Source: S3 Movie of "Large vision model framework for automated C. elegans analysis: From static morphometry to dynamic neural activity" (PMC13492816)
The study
The authors build TWARDIS, Python software that uses general-purpose segmentation models (SAM, SAM2) to outline C. elegans and its parts in images and videos, and test it on body shape, swimming, crawling and calcium imaging.

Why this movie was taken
It is an example of the calcium imaging test. An early-adult worm expressing GCaMP3.3 (brighter when calcium rises) in the RIA interneuron is held in a microfluidic device with its head free to move. Streams of neutral buffer and the attractive odour isoamyl alcohol switch every 10 s; the switches are not marked. Wide-field fluorescence, 40x, 10 frames per second, about 1 min. Top: original recording with the computed body mask in purple and head angle in degrees (0 is straight; the sign gives the side). Boxed inset: masks of three RIA axonal compartments, nrD (orange), nrV (blue), loop (green). Below: head angle, then normalised fluorescence of nrD, nrV and loop; time axis 0 to about 61 s. No scale bar.

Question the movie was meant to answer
How well do the masks follow the body and the three compartments as the head moves, and how do head angle and compartment calcium vary over time?

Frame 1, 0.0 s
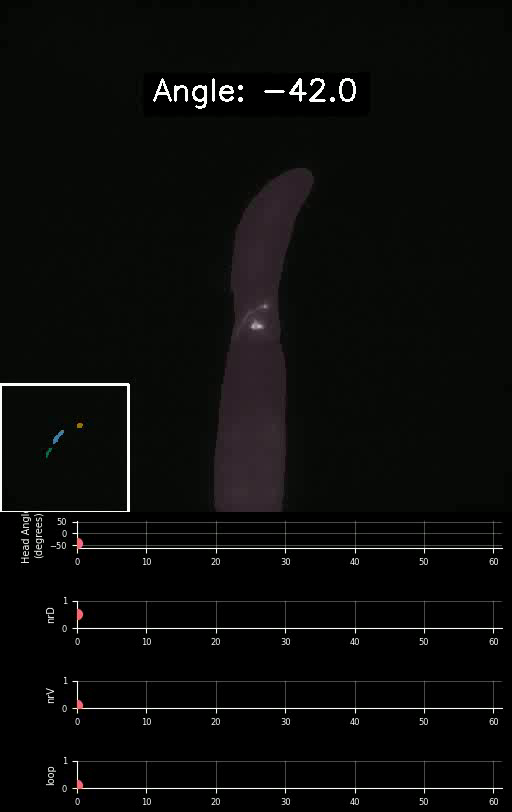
RIA is a head interneuron whose single process runs through the nerve ring, where it both receives and sends synapses. Earlier work showed that its axon handles calcium in compartments. SMD head motor neurons release acetylcholine onto muscarinic receptors in nrD and nrV, so nrD calcium rises during dorsal bends and nrV calcium during ventral bends, giving RIA a copy of the head's own movement. Sensory pathways feed glutamate mainly into the loop, and odour changes can drive calcium in all three compartments together, with removal of an attractive odour typically raising it. Here the head swings freely while isoamyl alcohol and buffer alternate, so local movement signals and shared sensory ones can both appear.

At the start the head is strongly bent, at −42°, toward the side of the axon where nrD lies. nrD sits near half of its normalised range, while nrV and loop are near their floors, as expected if this is a dorsal bend with only the dorsal compartment engaged. One time point cannot establish that, and each trace is probably scaled to itself, so levels cannot be compared directly. The brightest spot, behind the axon and left out of the masks, is probably the RIA cell body.

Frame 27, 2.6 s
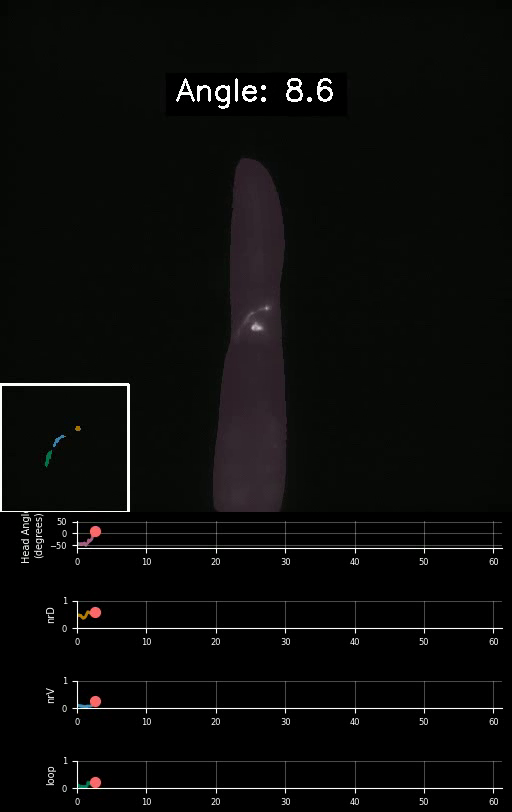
The head holds its dorsal-side bend near −45° for about 1.5 s, then swings about 50° in about a second, passing straight to +8.6°. The dorsal neck muscles are probably relaxing as the opposing ventral ones contract, driven by the switch between dorsal and ventral SMD neurons.

RIA's nrV stays near its floor during the hold and reaches about 0.25 only late in the swing, as expected if ventral motor feedback is beginning to arrive. nrD does not show the matching fall: it dips to about 0.4 during the hold, recovers to about 0.6 just as the head starts to move, and stays near there. The loop rises from near zero to about 0.2 at the same time as nrD's recovery, before nrV. Calcium here is therefore not simply reciprocal; a weak shared input, perhaps sensory, may be added to the movement signal. These steps are small, and the loop mask also lengthens, so changing mask coverage could contribute.

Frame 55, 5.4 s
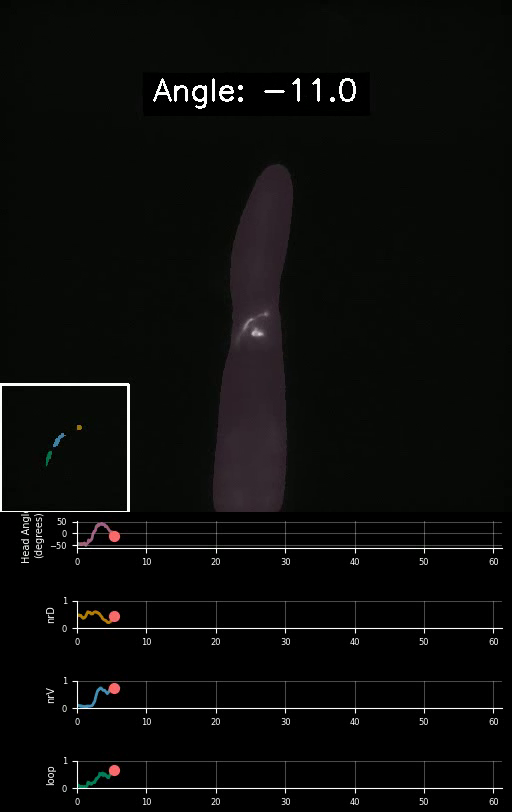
RIA now shows a reciprocal change between nrD and nrV that was missing earlier, but the loop rises with it, so a common input is probably added from the start. As the head completes its ventral bend, peaking near +42° at about 3.5 s, nrV climbs from 0.25 to about 0.75, most of it within half a second, and the loop climbs in step from 0.2 to about 0.5. nrD lags: it stays near 0.6 until the bend is almost complete, then sinks to about 0.2 as the head begins to return. Ventral SMD input onto nrV with fading dorsal drive fits the split between nrV and nrD, but it does not by itself explain the loop. nrD's lag perhaps reflects slow calcium clearance and sensor decay.

During the return swing to −11°, nrV first slips to about 0.55 and the loop to 0.4. From about 4.6 s both recover while the head is still moving dorsally, nrV to 0.75 and the loop to about 0.65, and nrD rebounds last, to about 0.4. Dorsal feedback can explain nrD, but not nrV or the loop; a common input, perhaps sensory, probably contributes, though no odour switch is marked. The nrV and loop stretches of axon, and the probable cell body, also brighten in the recording itself, so this is not just a mask effect.

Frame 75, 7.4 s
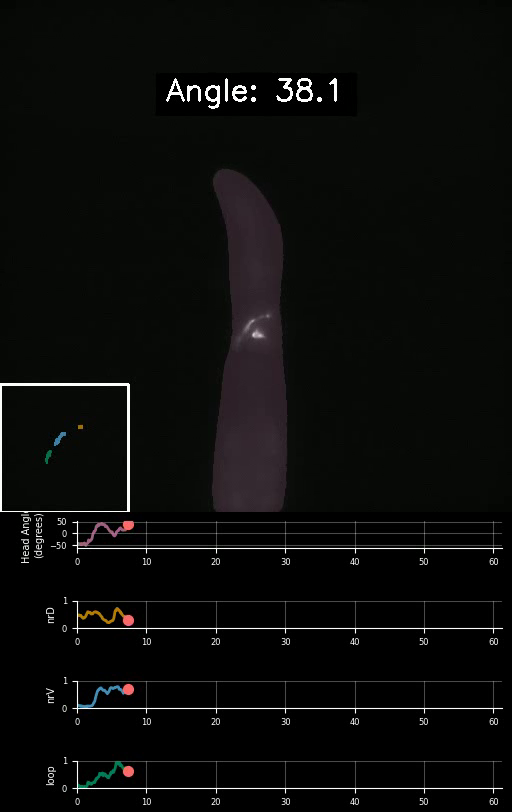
The shared calcium rise in RIA peaks and fades, and the motor pattern then separates the compartments again. Near 6 s all three are high: the loop reaches the top of its scale, nrD about 0.7 and nrV about 0.8, and the probable cell body brightens with them, so the rise seems to involve the whole neuron. The head is near straight and already turning ventrally, so dorsal feedback alone cannot explain this synchrony. A brief common input, perhaps sensory, remains the better explanation, though no odour switch is marked; RIA also shows spontaneous loop events in other recordings [PMC6325537].

All three then fall. The ventral swing pauses, slipping from about 22° to 14°, and nrV dips to about 0.6. As the head bends on to 38°, nrV recovers to about 0.75 while nrD sinks to 0.3 and the loop to 0.65. That split fits renewed ventral SMD drive onto nrV, with dorsal drive withdrawn and the common signal decaying. The axon itself barely shifts because the bend is mostly ahead of it, so large motion errors in the masks are less likely here.

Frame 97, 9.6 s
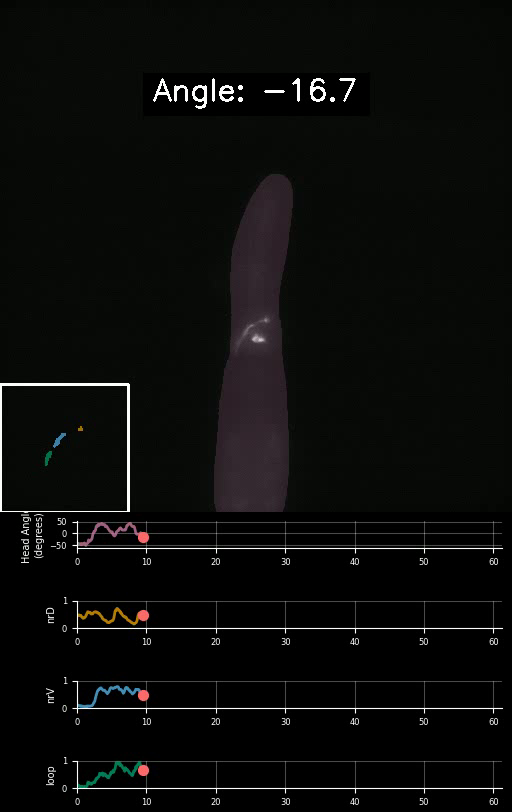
RIA goes through a second shared calcium rise, and the motor pattern then separates nrD from nrV again. While the head holds its ventral bend near 39°, all three compartments are already falling. Ventral drive onto nrV is probably weakening before the muscles release the bend.

The head then swings dorsally, from 29° to about straight in under a second. nrV and the loop turn upward first, as the bend is released, and nrD, starting from about 0.2, jumps to 0.45 as the head straightens. Near 8.9 s the loop is back close to the top of its scale and nrV near 0.7, and the probable cell body brightens too. As the head bends on to −17°, nrD stays near 0.5 while nrV drops to about 0.5 and the loop to 0.65, as expected if dorsal SMD input replaces ventral.

Two shared peaks about 3 s apart cannot both be direct responses to switches 10 s apart. Both rises strengthened as the head left a ventral bend, so an input linked to that movement, a spontaneous RIA event or a common focus change is also possible. The link could also run the other way: in other recordings, removing an attractive odour while the head is bent raises calcium along the whole axon and triggers a rapid head withdrawal [PMC6325537].

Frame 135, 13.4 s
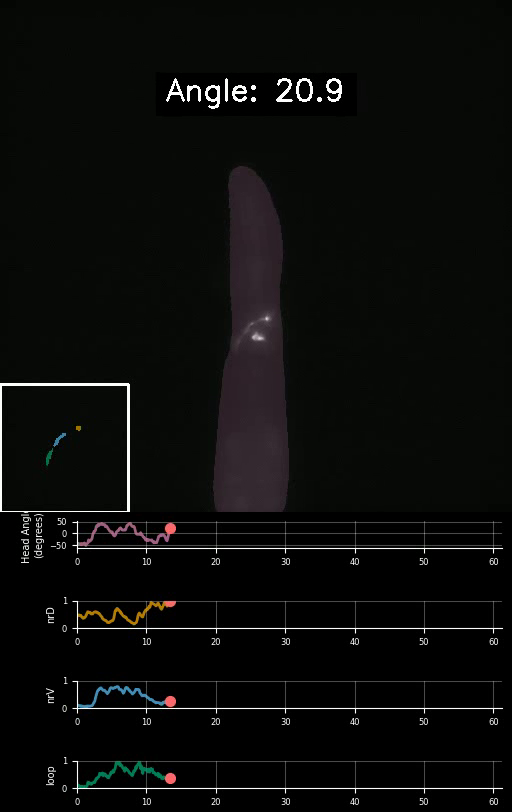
RIA now gives its clearest reciprocal motor signal so far, with no shared peak like the earlier two. As the head bends dorsally from −17° to almost −40° at about 11.4 s, nrD climbs from 0.5 to about 0.9 while nrV declines steadily to about 0.2. This fits sustained dorsal SMD acetylcholine acting on nrD as ventral drive is withdrawn. The nrD spot also brightens in the recording as the nrV stretch dims, and such opposite changes argue against a common focus shift here.

nrD dips to about 0.75 as the head relaxes to near −10°, in step with a partial release. It is already back near 0.9 by 12.6 s, however, while the head is still between −5 and −10° and before it bends back to −32°. nrD is therefore not simply reading the angle; dorsal SMD drive may return before the muscles rebend the head. The loop sinks to about 0.4, consistent with a fading common input.

The head then flips about 50° ventrally in some 0.4 s, to +21°, yet nrD is at the top of its scale and nrV has barely risen to 0.25. Calcium clearance and sensor decay probably lag this fast swing. nrD was only about 0.5 during the stronger opening bend, which also shows that head angle alone does not set its level.

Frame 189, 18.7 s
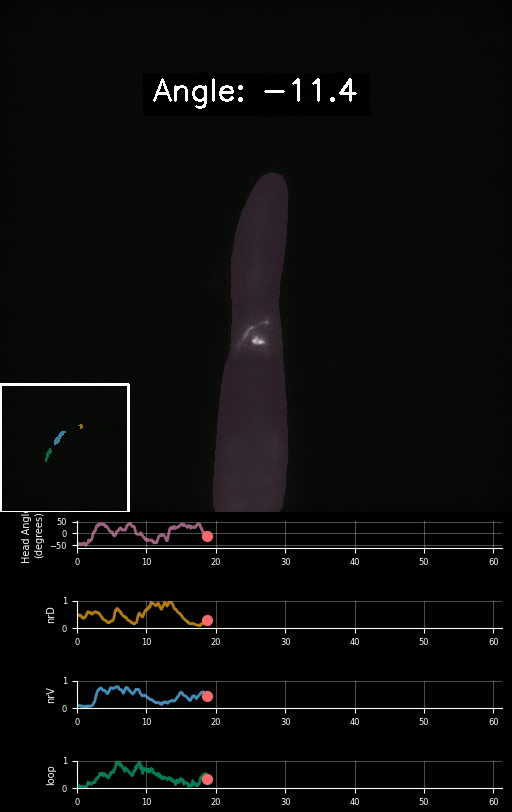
RIA calcium now crosses over from nrD to nrV during a sustained ventral bend, supporting the idea that the earlier mismatch was mostly lag. With the head held at roughly 20 to 38° until about 17.5 s, nrD falls smoothly from the top of its scale to about 0.1, taking about a second and a half to halve. Withdrawn dorsal SMD drive, slow calcium clearance and sensor decay probably all shape that slow fall. nrV climbs to about 0.6 by 15 s, as ventral feedback predicts, but then drops to 0.3 although the bend persists, so it does not simply report head angle.

A further shared rise then accompanies the return to −11°. The loop leaves 0.15 and nrV turns upward just as the bend begins to relax; by about 18.1 s they reach roughly 0.5 and 0.6, while nrD is still low. nrD then reaches 0.3 as the other two slip. The probable cell body and the loop stretch brighten strongly in the recording, so the event is larger than the modest loop trace suggests. The same order accompanied the return swing near 8.9 s, favouring a movement-linked input, though sensory input remains possible.

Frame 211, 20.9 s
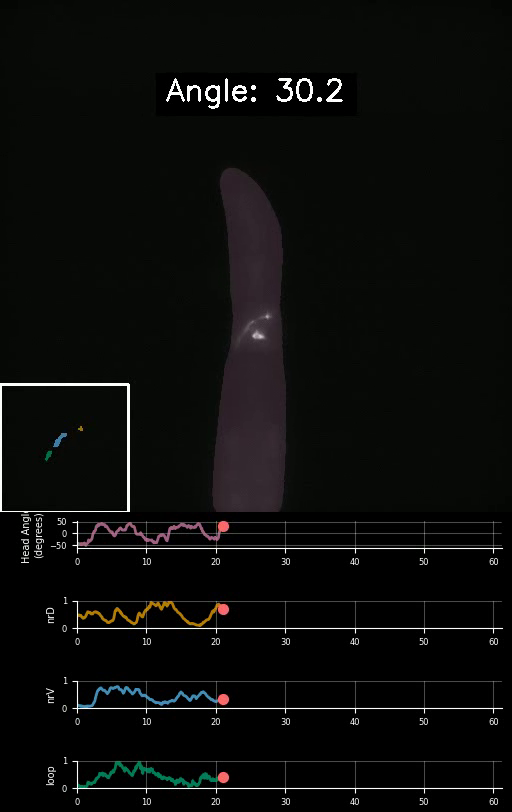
RIA's motor signal switches back to nrD during a second, shallower dorsal bend. As the head moves from −11° to −25° and holds near −20° until about 20.3 s, nrD climbs from 0.3 to nearly 0.9, while nrV slides from 0.45 to about 0.28. The nrD spot also brightens in the recording. nrD keeps rising while the angle is almost steady, so it probably accumulates calcium under sustained dorsal SMD input rather than reading out instantaneous angle.

The head then flips ventrally by nearly 60° in about 0.6 s, to 30°. nrD begins to fall, to 0.7, but nrV only edges up to about 0.33, repeating the lag seen after the similar flip at 13.4 s. Withdrawn dorsal drive may lower nrD before ventral feedback builds up in nrV.

The loop changes little, and this fast pass through straight brings no shared peak. Simply crossing the midline therefore does not explain the earlier shared rises, and large movement does not by itself create a common signal.

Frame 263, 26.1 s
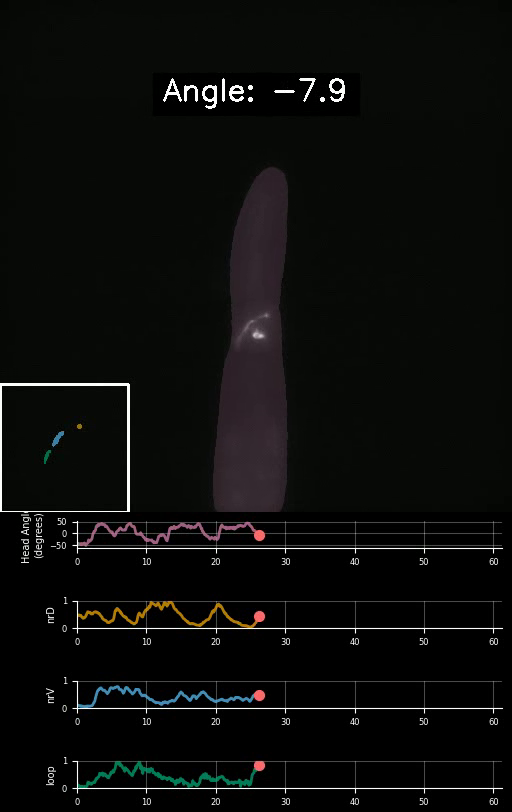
RIA loses its dorsal signal during a four-second ventral hold, then shows another rise shared by all three compartments as the head returns dorsally. While the head stays near 21 to 44°, nrD sinks from 0.7 almost to its floor, consistent with withdrawn dorsal SMD drive and slow calcium clearance. nrV stays between about 0.3 and 0.4 even as the bend deepens, so lag cannot explain its weak response this time; ventral input or nrV's response to it is probably reduced.

As the head swings to −8°, the loop leads, jumping from about 0.2 to 0.85 in roughly a second; nrV rises with it to nearly 0.5, and nrD follows about half a second behind to 0.45. The loop stretch and the probable cell body brighten in the recording itself, so the jump is not made by the changing loop mask. Dorsal feedback can explain nrD, but the rest suggests common input. In other recordings, whole-axon events likewise peak first in the compartment on the side of the bend and later in the opposite one [PMC6325537]. The shared rises so far accompany dorsally directed returns, but this one also comes about 20 s after the first, one full odour cycle, so a sensory contribution regains plausibility.

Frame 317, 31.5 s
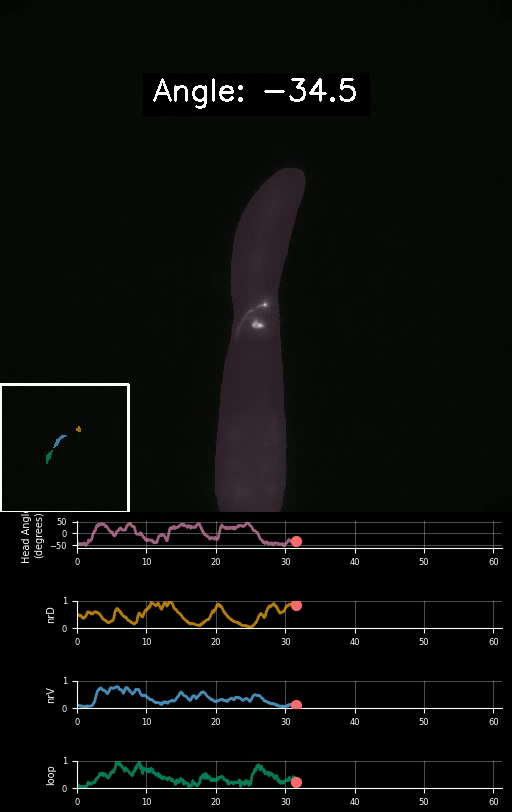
RIA's shared calcium rise fades and a strong dorsal motor signal takes over. The head swings on from −8° to −40° in about a second and stays bent. nrD pauses near 0.5, then climbs to about 0.9 by 28.3 s, while nrV falls from 0.5 to about 0.1 and remains near its floor. This fits sustained dorsal SMD acetylcholine on nrD with ventral drive withdrawn. The loop drops from 0.85 to about 0.5, lingers, then sinks to 0.25 by about 29 s, as expected if a common input has ended.

nrD does not follow bend depth, though. It falls to about 0.6 by 29.2 s while the head is almost steady at −40 to −46°, and it is already recovering when the bend is deepest, −53°, half a second later. It then reaches about 0.95 as the head eases to about −30°. The opening bend near −45° also had only moderate nrD calcium. Fluctuating SMD drive or muscarinic response could cause the dip, but a slight focus shift of this small compartment could do the same. nrD therefore reports bend direction better than amplitude here.

As nrD peaks near 31 s, nrV and the loop show a slight bump, to about 0.2 and 0.4, possibly a weak common input.

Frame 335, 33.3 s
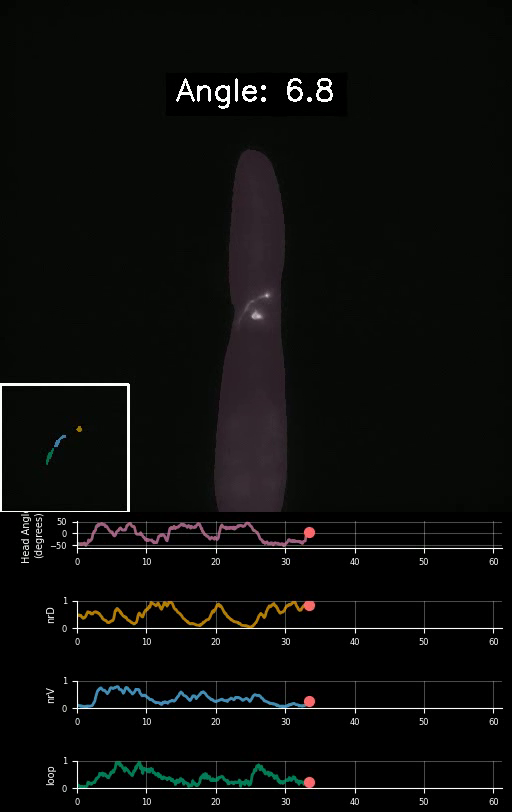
RIA begins to gain a ventral signal while its dorsal signal persists, because the head leaves the dorsal bend faster than the compartments can exchange calcium. The head stays bent at −34 to −41° until about 32.7 s, then swings nearly 37° in about 0.4 s and slows just past straight, at 6.8°. Such speed suggests dorsal muscle release together with ventral contraction, probably through a switch in SMD activity.

nrV leaves its floor during this swing, rising from about 0.1 to 0.25, as early ventral feedback predicts. nrD stays near 0.9, the same lag as at earlier flips, while the loop shows no sustained rise.

Before the swing, nrD dips to about 0.7 near 32.1 s, then recovers. The dip develops while the angle is steady near −34 to −36°, and the recovery begins as the bend deepens to −41°, so bend depth cannot explain it. Fluctuating dorsal SMD input or small focus changes remain possible.

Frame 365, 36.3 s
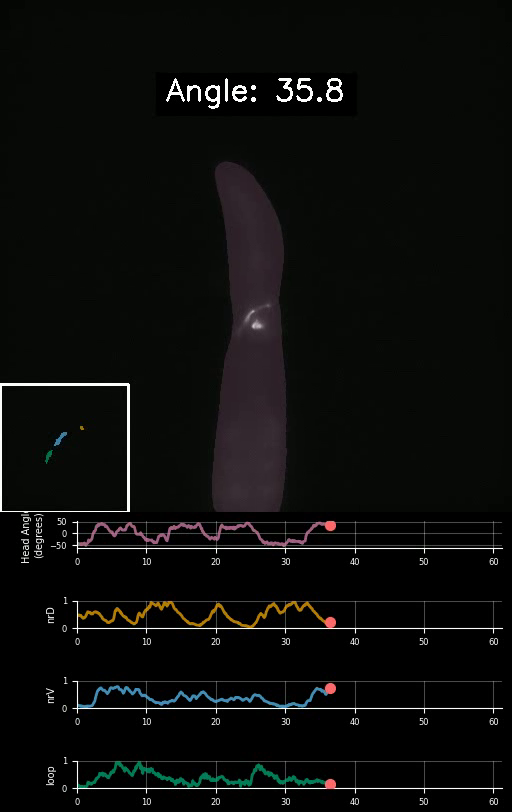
RIA now completes a clean switch from dorsal to ventral signalling, confined to nrD and nrV. As the head bends on from 6.8° to 43° and then settles near 36°, nrV climbs from 0.25 to about 0.7 within about a second, and nrD falls from 0.9 to about 0.2 over some 2.5 s. The nrV stretch brightens in the recording as the nrD spot fades. This fits ventral SMD acetylcholine driving nrV while nrD, its input withdrawn, slowly clears calcium. The loop stays below about 0.3, so a large common input is unlikely.

nrV reached only about 0.4 during the similar ventral hold near 21–25 s, so its weak response then was reversible and cannot be explained by bleaching. The effective ventral drive probably varies between bends. It may also vary within one: nrV dips to 0.55, then rebounds to about 0.73 while the angle barely changes, although its mask also thickens slightly.

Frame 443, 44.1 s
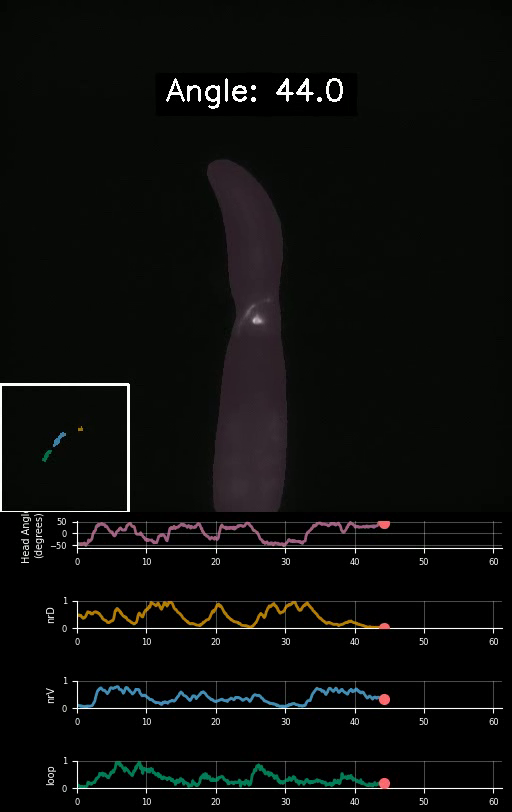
RIA keeps a ventral motor signal through a long ventral posture, but the signal then runs down although the bend persists. The head holds near 40°, relaxes dorsally to about 5–10° near 38.3 s without crossing to the other side, and rebends within about a second, reaching 47°. nrV stays mostly between 0.55 and 0.75 through this, as expected if ventral calcium outlasts a brief release.

The loop rises from about 0.2 to 0.5 as the head releases, the probable cell body brightens with it, and nrD makes a small bump to about 0.25, roughly a second later. Brief dorsal SMD input could explain nrD. The loop again rises on a dorsally directed return, only about 12 s after its 26 s rise, so a movement-linked input looks more likely than a strict 20 s odour cycle.

After about 40.5 s nrV falls to 0.35, and its axon stretch dims, while the head holds near 26–30° and then deepens to 47°. nrD reaches its floor, so no dorsal signal replaces it; ventral drive or the muscarinic response is probably weakening, though focus drift could contribute.

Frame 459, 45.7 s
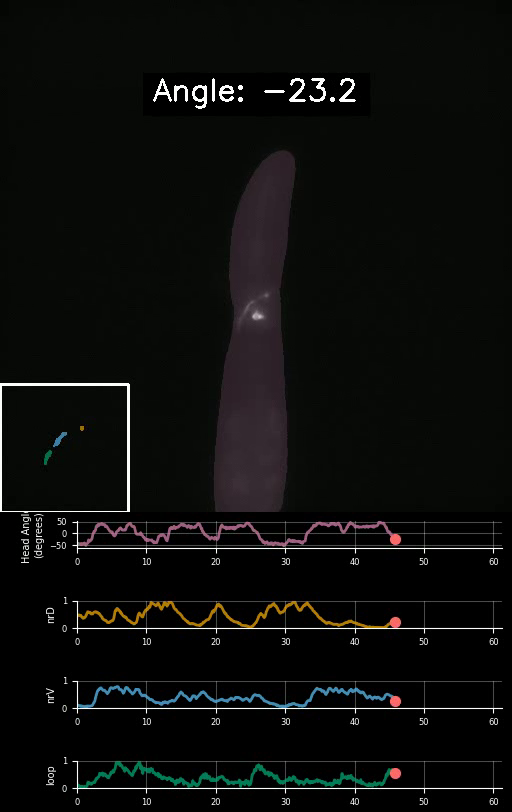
RIA undergoes another shared calcium rise as the head returns dorsally, and the motor pattern then begins to separate nrV from nrD. The head releases its ventral bend quickly, from 44° to 6.7° in about half a second, pauses, then bends on more slowly to −23°, probably as dorsal muscles take over. The loop rises most, from 0.2 to about 0.7 near 44.9 s. nrV climbs with it from 0.33 to about 0.53 but peaks slightly earlier, while nrD leaves its floor for only about 0.15.

nrV rises just as ventral drive should be ending, so motor feedback alone cannot explain it. As the head crosses straight, nrV falls to about 0.27 and nrD reaches 0.2–0.3, as expected if dorsal SMD input is replacing ventral.

This loop peak follows the 26 s peak by about 19 s, close to one odour cycle, and again accompanies a dorsal return. Sensory and movement-linked inputs therefore remain entangled, and may act together.

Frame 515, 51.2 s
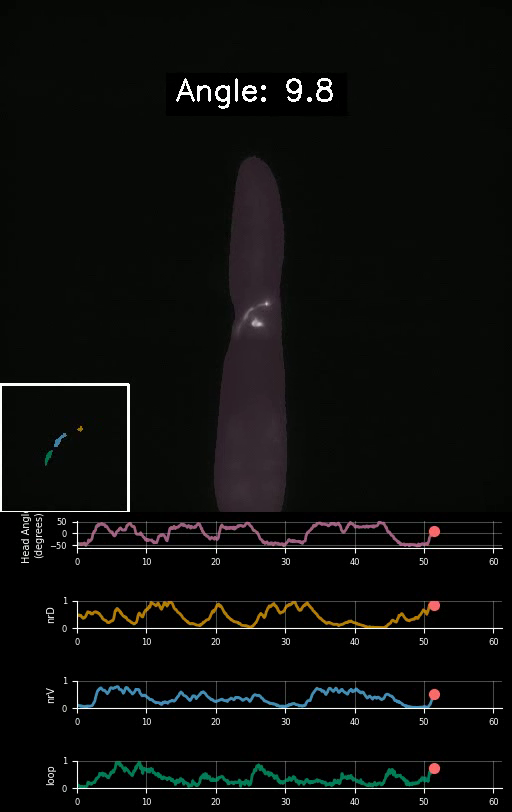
RIA first carries a modest dorsal signal through a deep, long dorsal bend, then a whole-neuron rise spreads as the head swings ventrally. The head reaches −47° by 46.5 s and holds to about 50.3 s. nrV sinks to its floor and the loop to about 0.2, as expected when ventral drive and the common input are withdrawn. nrD reaches about 0.55, falls to 0.3 near 47.7 s with the angle steady at −48°, and climbs back past 0.5 while the bend is at its deepest, −51 to −54°. Depth therefore does not suppress nrD; dorsal SMD drive, or the focus on nrD, probably fluctuates.

The head then flips about 52° in under a second, to 9.8°. The compartments do not rise together: by about 50.7 s, with the head still bent dorsally at −17°, nrD has jumped from 0.55 to 0.85 and the loop from 0.3 to 0.6, while nrV is still near its floor. nrV then climbs to 0.5 as the head passes straight. Ventral feedback can explain nrV, but not nrD or the loop, so a common input is likely, though a focus change could contribute. In other recordings, whole-axon events also appear first in the compartment on the bent side and later in the opposite one [PMC6325537]. My earlier link between shared rises and dorsal returns is therefore too narrow, and the 6 s gap from the last loop peak does not fit one odour cycle.

